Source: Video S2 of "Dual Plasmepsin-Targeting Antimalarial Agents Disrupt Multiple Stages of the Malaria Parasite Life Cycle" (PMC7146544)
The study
The authors test small molecules from an aspartic protease inhibitor programme, including WM4, on malaria parasites at several life cycle stages.

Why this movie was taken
It belongs to an assay of schizont behaviour at the end of the blood-stage cycle. Synchronized Plasmodium falciparum (3D7) in human red blood cells were treated from the trophozoite stage, purified on a magnet, and held with Compound 1 (C1), which reversibly stops egress. C1 was washed out with warm medium just before filming. Single-panel, label-free DIC time lapse, stated as x63 oil, 1 frame per 0.5 s; events were counted over a 5 min window. No clock or scale bar is visible in the frames supplied. Not all schizonts are expected to be ready within the window, even without drug.

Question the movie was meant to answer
What do the schizonts do after C1 is removed, and do any release merozoites during filming?

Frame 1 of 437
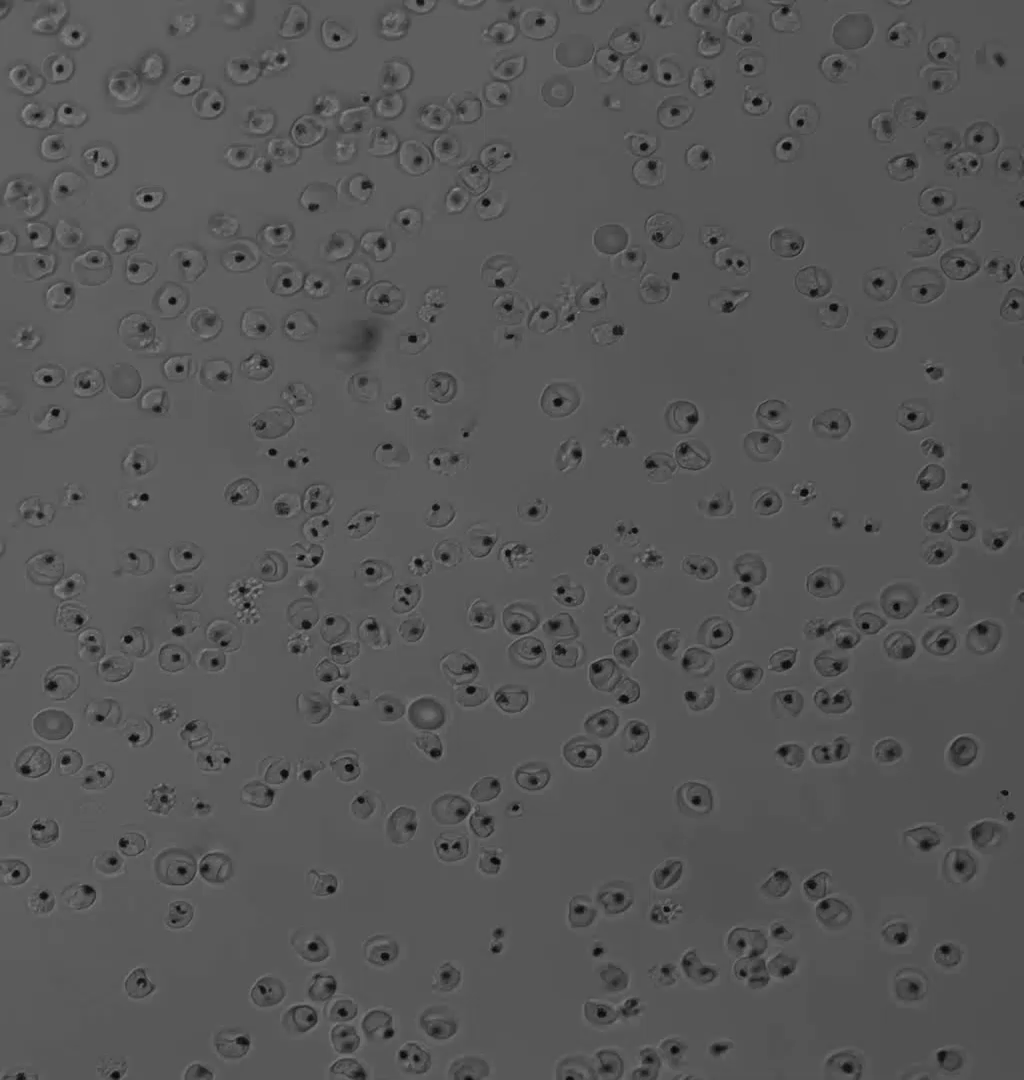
These are late blood-stage *P. falciparum* schizonts, each dividing inside a human red cell and enclosed by two membranes: the parasitophorous vacuole membrane and the host cell membrane. Most cells carry one compact dark spot, the haemozoin crystals left from haemoglobin digestion; a few have two, probably double infections. The rare smooth discs without pigment are uninfected cells, as expected after magnetic purification.

From other work, C1 blocks the parasite kinase PKG. Washout should restore PKG signalling, releasing the protease SUB1 into the vacuole; the vacuole membrane then breaks down, the host membrane ruptures and merozoites disperse. Plasmepsin X, the reported WM4 target, matures SUB1, so inhibition should stall this sequence even with PKG active. The movie tests whether it does, if this is the drug-treated file.

At the start, most schizonts are still enclosed: host outlines are continuous around pigmented parasites, several with internal arcs that may be parasite or vacuole boundaries. Individual merozoites are mostly unresolved, so maturity is uncertain. Scattered knobbly rosettes around pigment look like merozoite clusters, and bare pigment granules look like residual bodies. These cells probably ruptured before filming, through egress or handling, so only changes from here on can count as release.

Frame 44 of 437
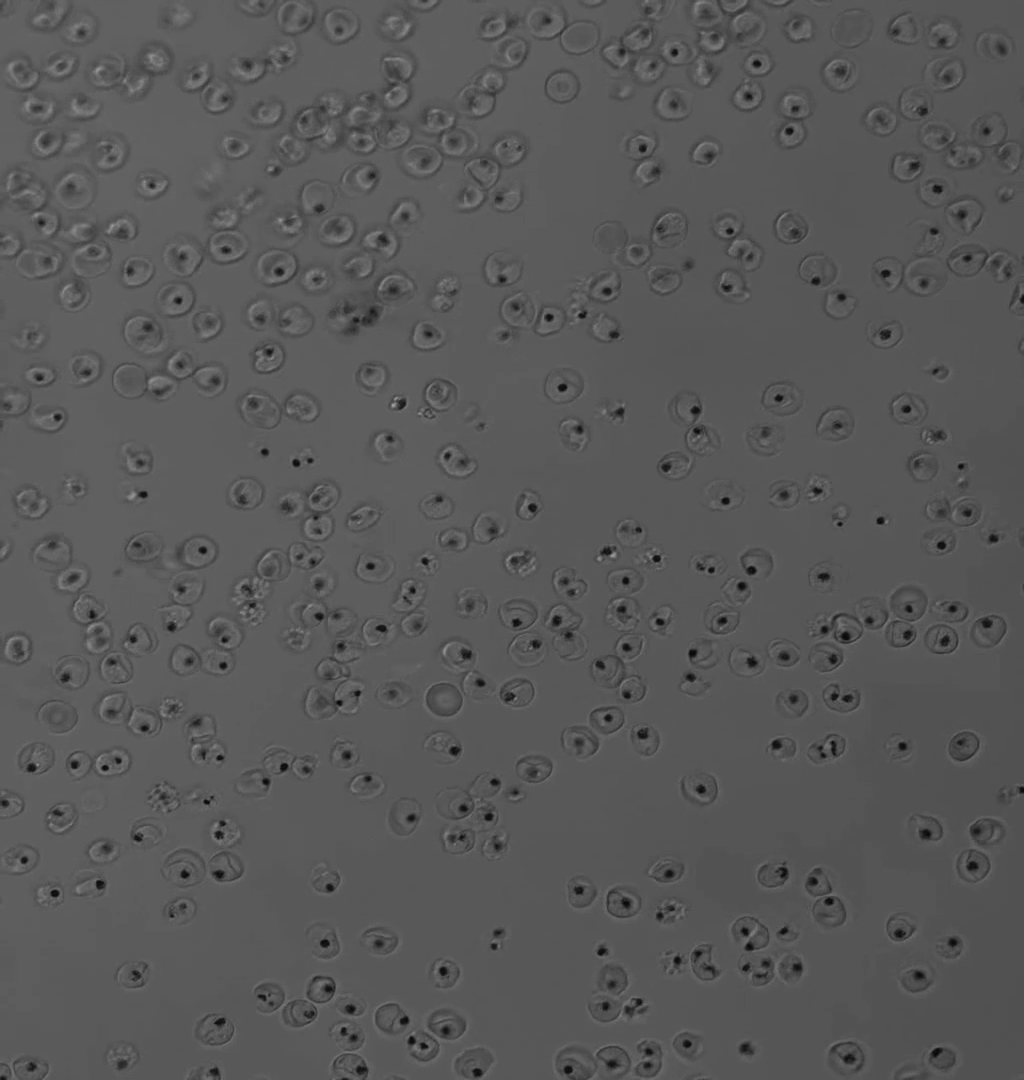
The schizonts show no clear merozoite release over this first stretch, about 21 s at the stated frame rate. Followed one by one, most pigmented parasites keep a continuous host outline. They shift and tumble in the medium, so their internal arcs and haemozoin change apparent position. Focus also drifts, so paler pigment toward the upper left is not evidence of haemozoin loss or vacuole breakdown.

The knobbly clusters present at the start remain compact around their pigment, which supports reading them as earlier ruptures. In untreated cultures, host rupture typically scatters merozoites within about a second, so these clusters probably hold merozoites that stay stuck together or failed to mature.

The intact schizonts may still be rebuilding PKG signalling after washout, may be too immature, or may lack active SUB1 if WM4 is present. So short a quiet period cannot separate these.

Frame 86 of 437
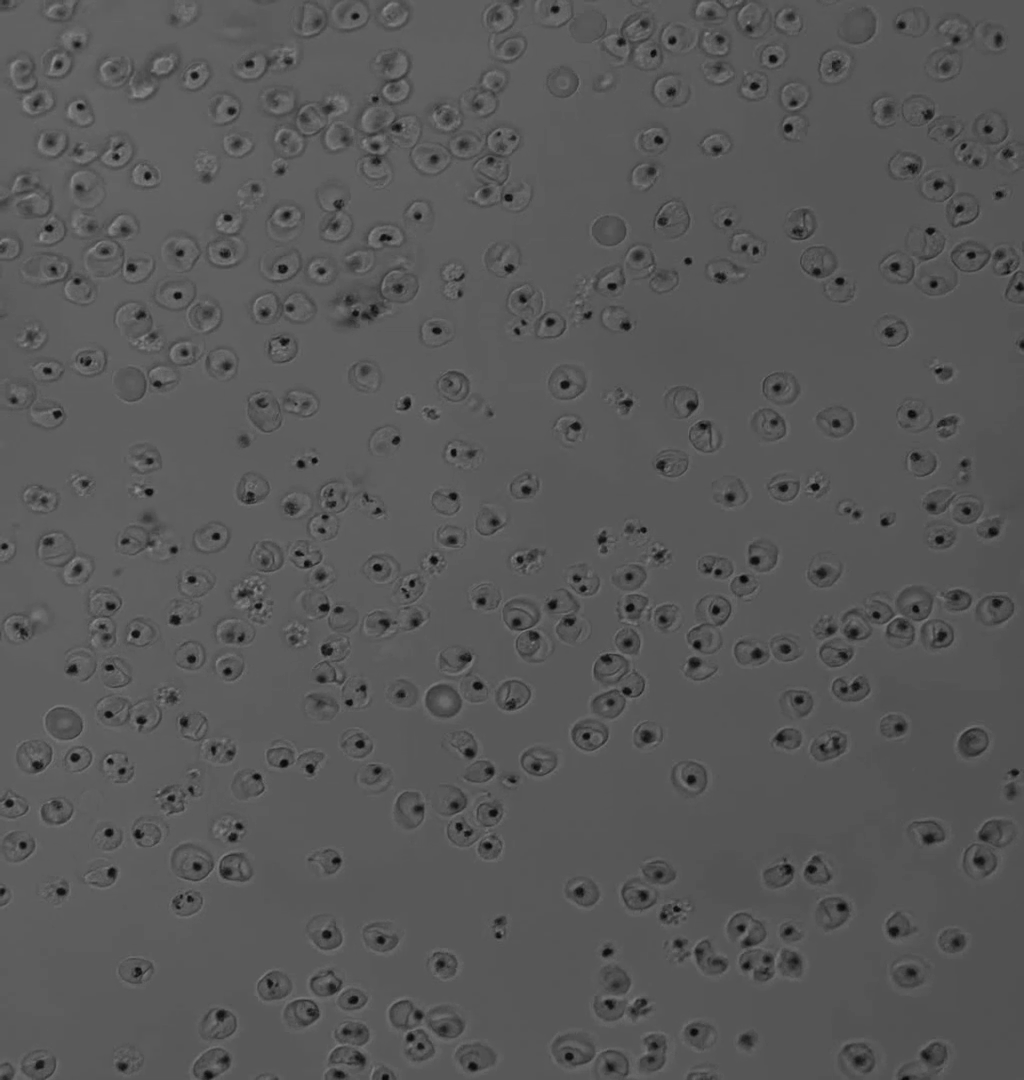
Most schizonts still hold their parasites inside the host cell about 43 s into filming, and none clearly bursts and scatters merozoites over this interval. The compact haemozoin that looked faint toward the upper left is distinct again after a refocus, so those parasites had kept their pigment and the earlier paling was optical.

Two cells are uncertain. One in the middle of the field, previously outlined, now looks granular around its pigment, and a small oval cell left of it now looks irregular and fragmented. Both changes show up with the refocus, so they may be ruptures or just a sharper, tilted view; neither has spread merozoites widely.

The older clusters, including the paired one among the left-hand cells, remain compact, so their merozoites probably still adhere to one another or to remnant membrane. This continued quiet would fit a block downstream of PKG, but slow recovery from C1 or immaturity explains it equally well.

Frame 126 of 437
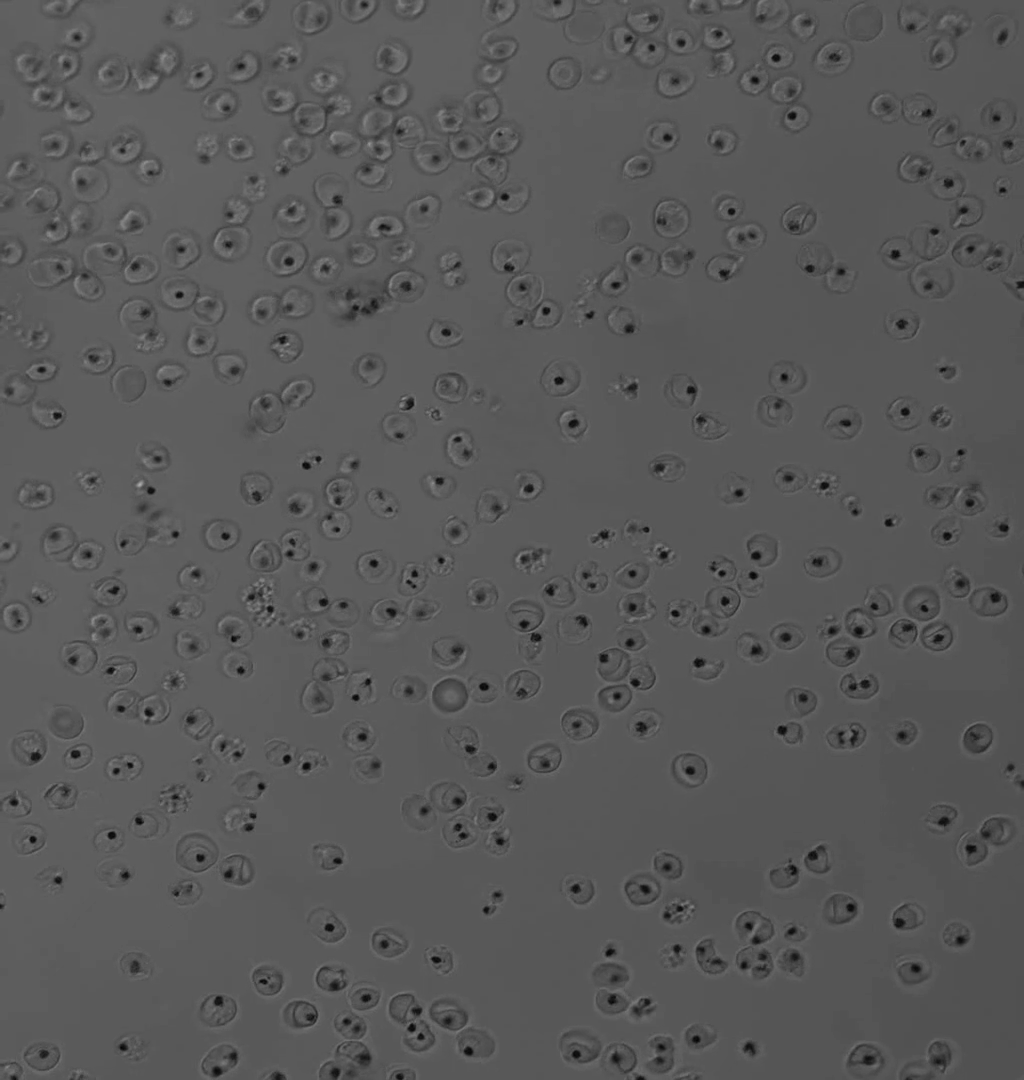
Most schizonts remain enclosed about 63 s into filming, but a few separated, merozoite-sized granules now lie outside any cell. They appear in the upper left at the left margin from about 53 s and spread there over roughly a cell width, beside a dark body that is probably haemozoin. A brood may have ruptured just beyond the margin, or one already open may have settled into view; the rupture itself was not seen.

In the left half, three to five granules also come loose in the gap between the paired cluster and the small rosette beside it. The rest of both groups stays together, and the cluster at lower left turns into a clearer ring around its haemozoin.

The two uncertain cells from the last note again show smooth outlines, so their granular look was probably tilt or focus. A pigmented cell near the bottom looks knobbly, perhaps only from reorientation.

In other work, loss of plasmepsin X left merozoite clusters, some only partly ruptured or poorly dispersed (PMC5928414). Immaturity or handling damage could look the same.

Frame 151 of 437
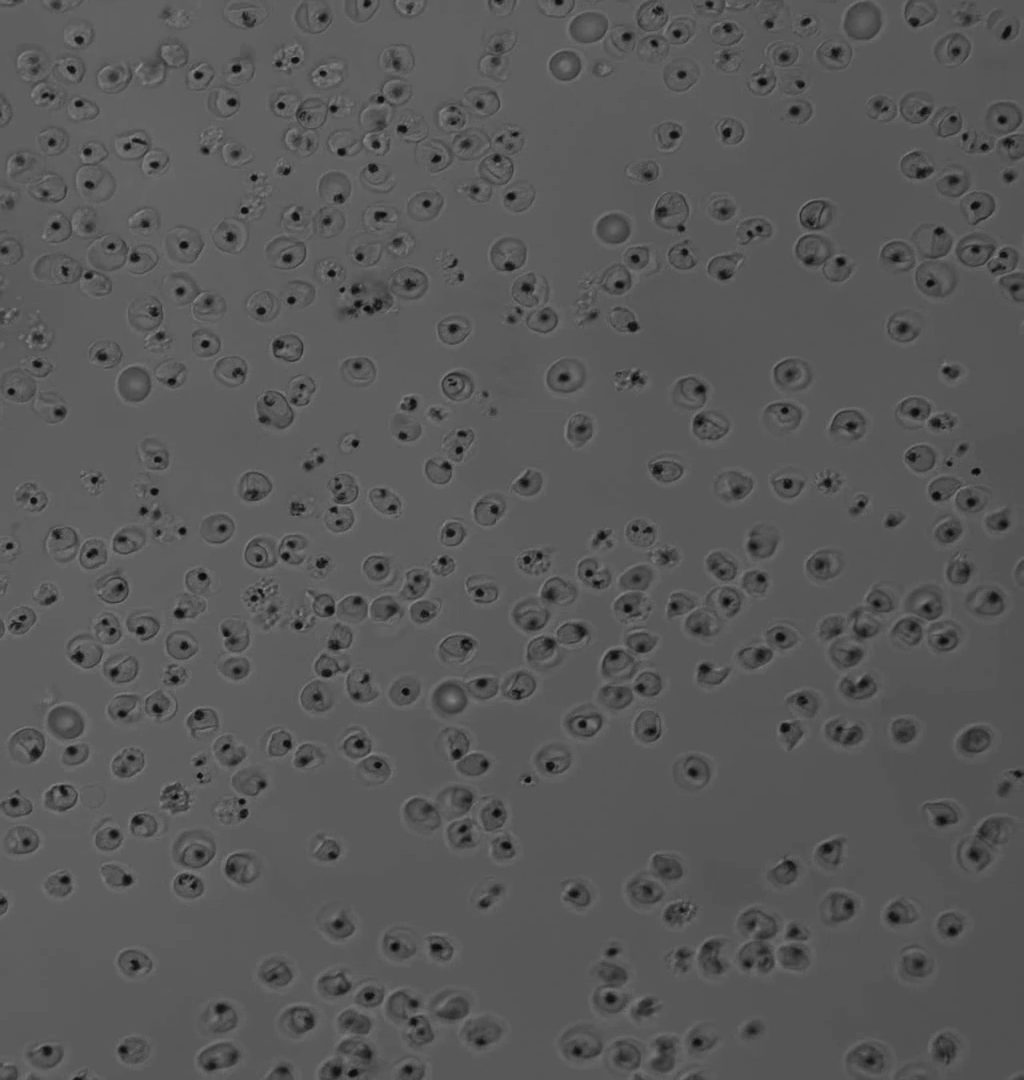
The schizonts stay largely enclosed about 75 s into filming, while the loose granules at the left margin keep drifting apart. Single ones now lie up to about a cell width from the dark body at the margin, and some sit beside the neighbouring rosette. Free merozoites would separate like this, so at least one brood probably came apart, although where and when its host cell opened was not seen.

The exposed groups elsewhere behave differently. The small rosette beside the paired cluster spreads no further, and the lower-left cluster stays compact; their merozoites are probably still tethered by membrane or residual cytoplasm. The faint, pigment-free ring near it may be the ghost of a lysed red cell.

The knobbly cell near the bottom again has a fairly smooth outline. Two cells on the left look more lobed or granular, but that came with a refocus, which also sharpened haemozoin toward the upper left, and nothing leaves them.

Continued enclosure of the majority remains compatible with inactive SUB1, immaturity or slow recovery from C1.

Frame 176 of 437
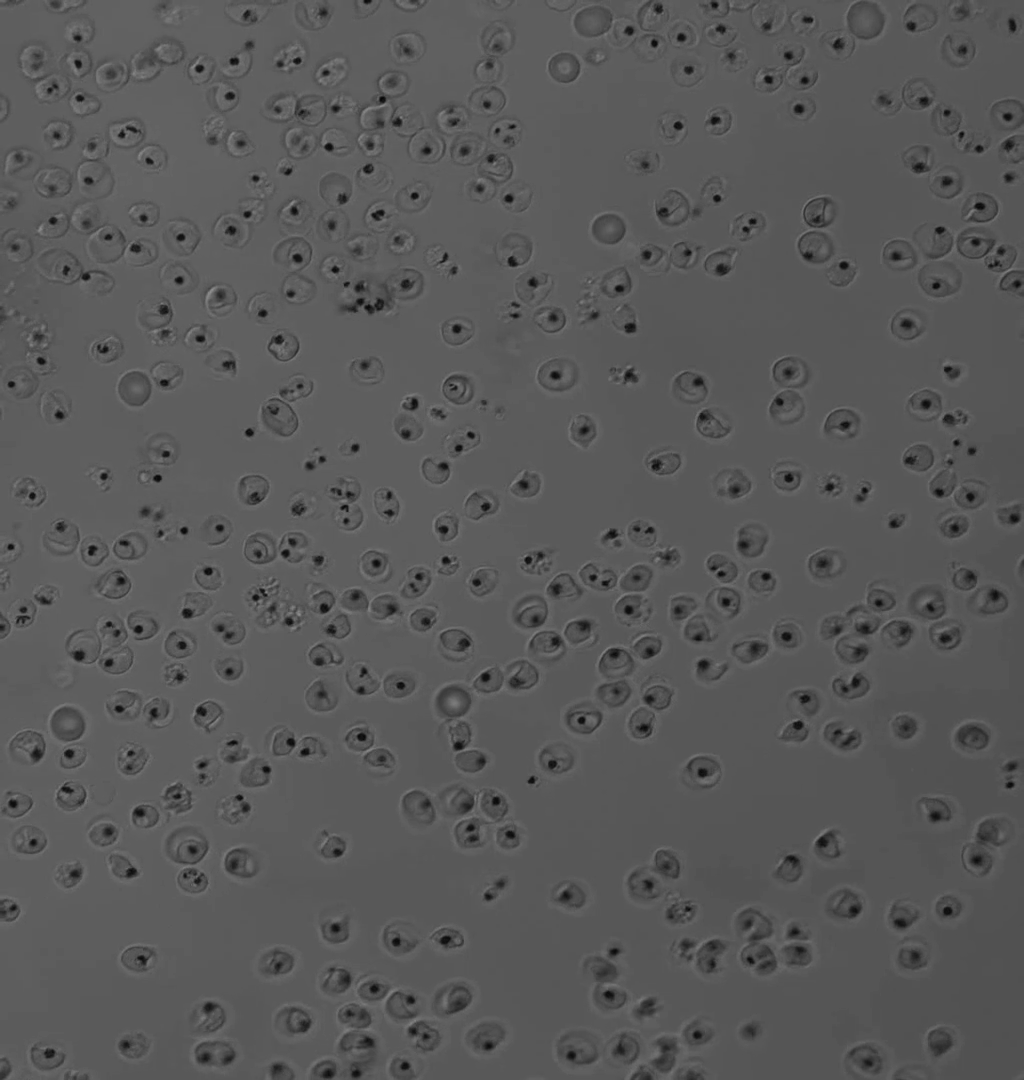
The schizonts remain in their host cells about 88 s into filming, and no new burst appears in this interval. Many still show a sharp internal arc around the pigmented parasite. In other work, the vacuole membrane breaks down before the host membrane, leaving merozoites loose inside the red cell. The persistent arcs therefore hint that many parasites have not reached even that first step, although DIC cannot tell a vacuole membrane from the parasite's own edge.

The loose granules at the left margin stay separate and mobile around their dark body, as merozoites freed from one another would. In contrast, the paired and lower-left clusters still hold together, and the faint ghost-like ring persists nearby.

A lobed cell left of the exposed clusters keeps its form, so it is probably a segmented schizont or an unseparated brood. A pigmented cell below it looks more granular, but it sheds nothing and may simply have turned.

Lasting cohesion fits merozoites that are tethered or incompletely separated, but does not show whether WM4, immaturity or handling caused it.

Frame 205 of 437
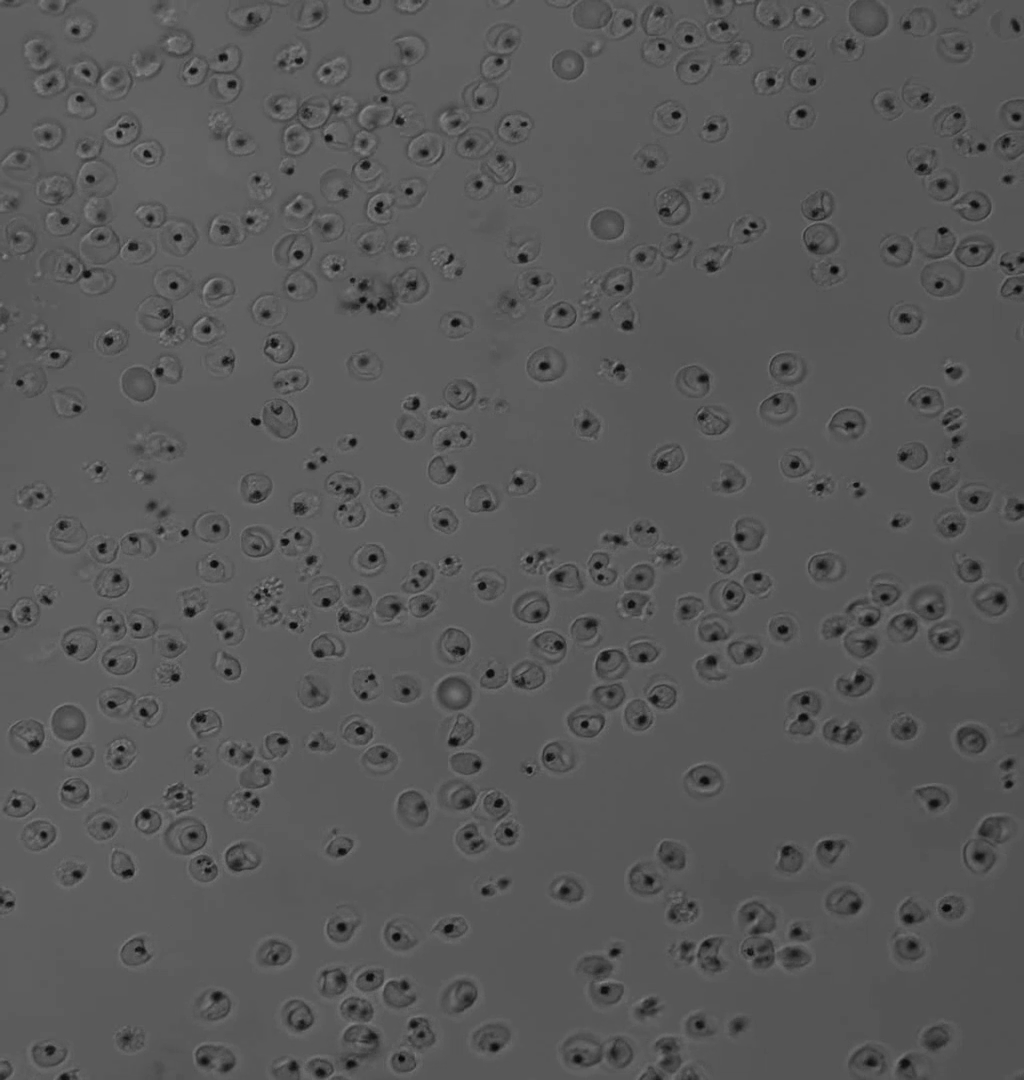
The schizonts still hold most of their parasites inside host cells about 102 s into filming, and no new burst appears. Internal arcs persist around the haemozoin in many of them, so there is no sign of a synchronous step toward egress.

The loose granules from the left margin have travelled farther: single ones now lie more than a cell width from the dark body there, one of them against an intact schizont. They look free of their siblings, whereas the exposed groups nearer the centre are not.

The small granular cell left of centre, among the exposed clusters, still looks fragmented, which strengthens the case that it lacks an intact host outline. The lower partner of the paired cluster looks sparser, with its pigment exposed, but no wave of merozoites leaves it. The granular body near the bottom left edge, already granular around its pigment at about 22 s, shows its rosette form more clearly, probably because it turned or came into better focus.

Broods that mostly stay together would fit incomplete processing of merozoite surface proteins by SUB1, but immaturity and handling damage remain possible.

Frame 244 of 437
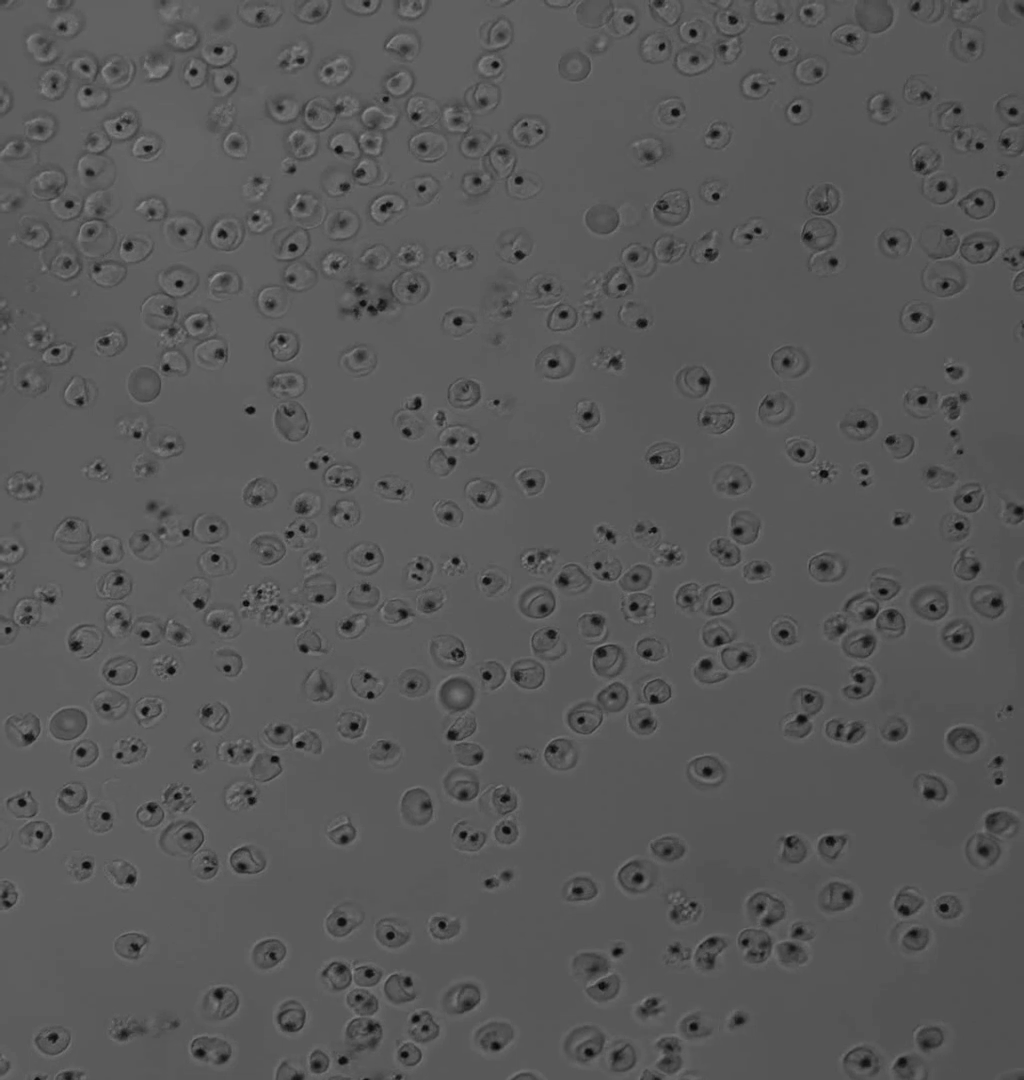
Ruptured remnants are settling among the schizonts, and no cell bursts by about 122 s. Near the bottom left edge, a blurred patch appears a little apart from the rosette at about 102 s, drifts up against it and sharpens enough to show its own pigment. The rosette keeps its granules and haemozoin throughout, so two separate objects now lie side by side. A second blurred, pigmented patch comes into view in the upper middle beside an intact schizont, which keeps its outline. Both are probably clumps from earlier ruptures sinking toward the coverslip.

The paired cluster left of centre opens further at about 106 to 112 s. A lobe with its own pigment moves away from the upper partner, so the group now has several pigmented lobes, probably several broods stuck together. The lobes stay within about a cell width, and the merozoites in each still cohere.

A single granule from the left-margin group now lies about two cell widths from its dark body.

Nearly all other schizonts stay enclosed, many with internal arcs. Poor separation fits low SUB1 activity, but also a largely immature population.

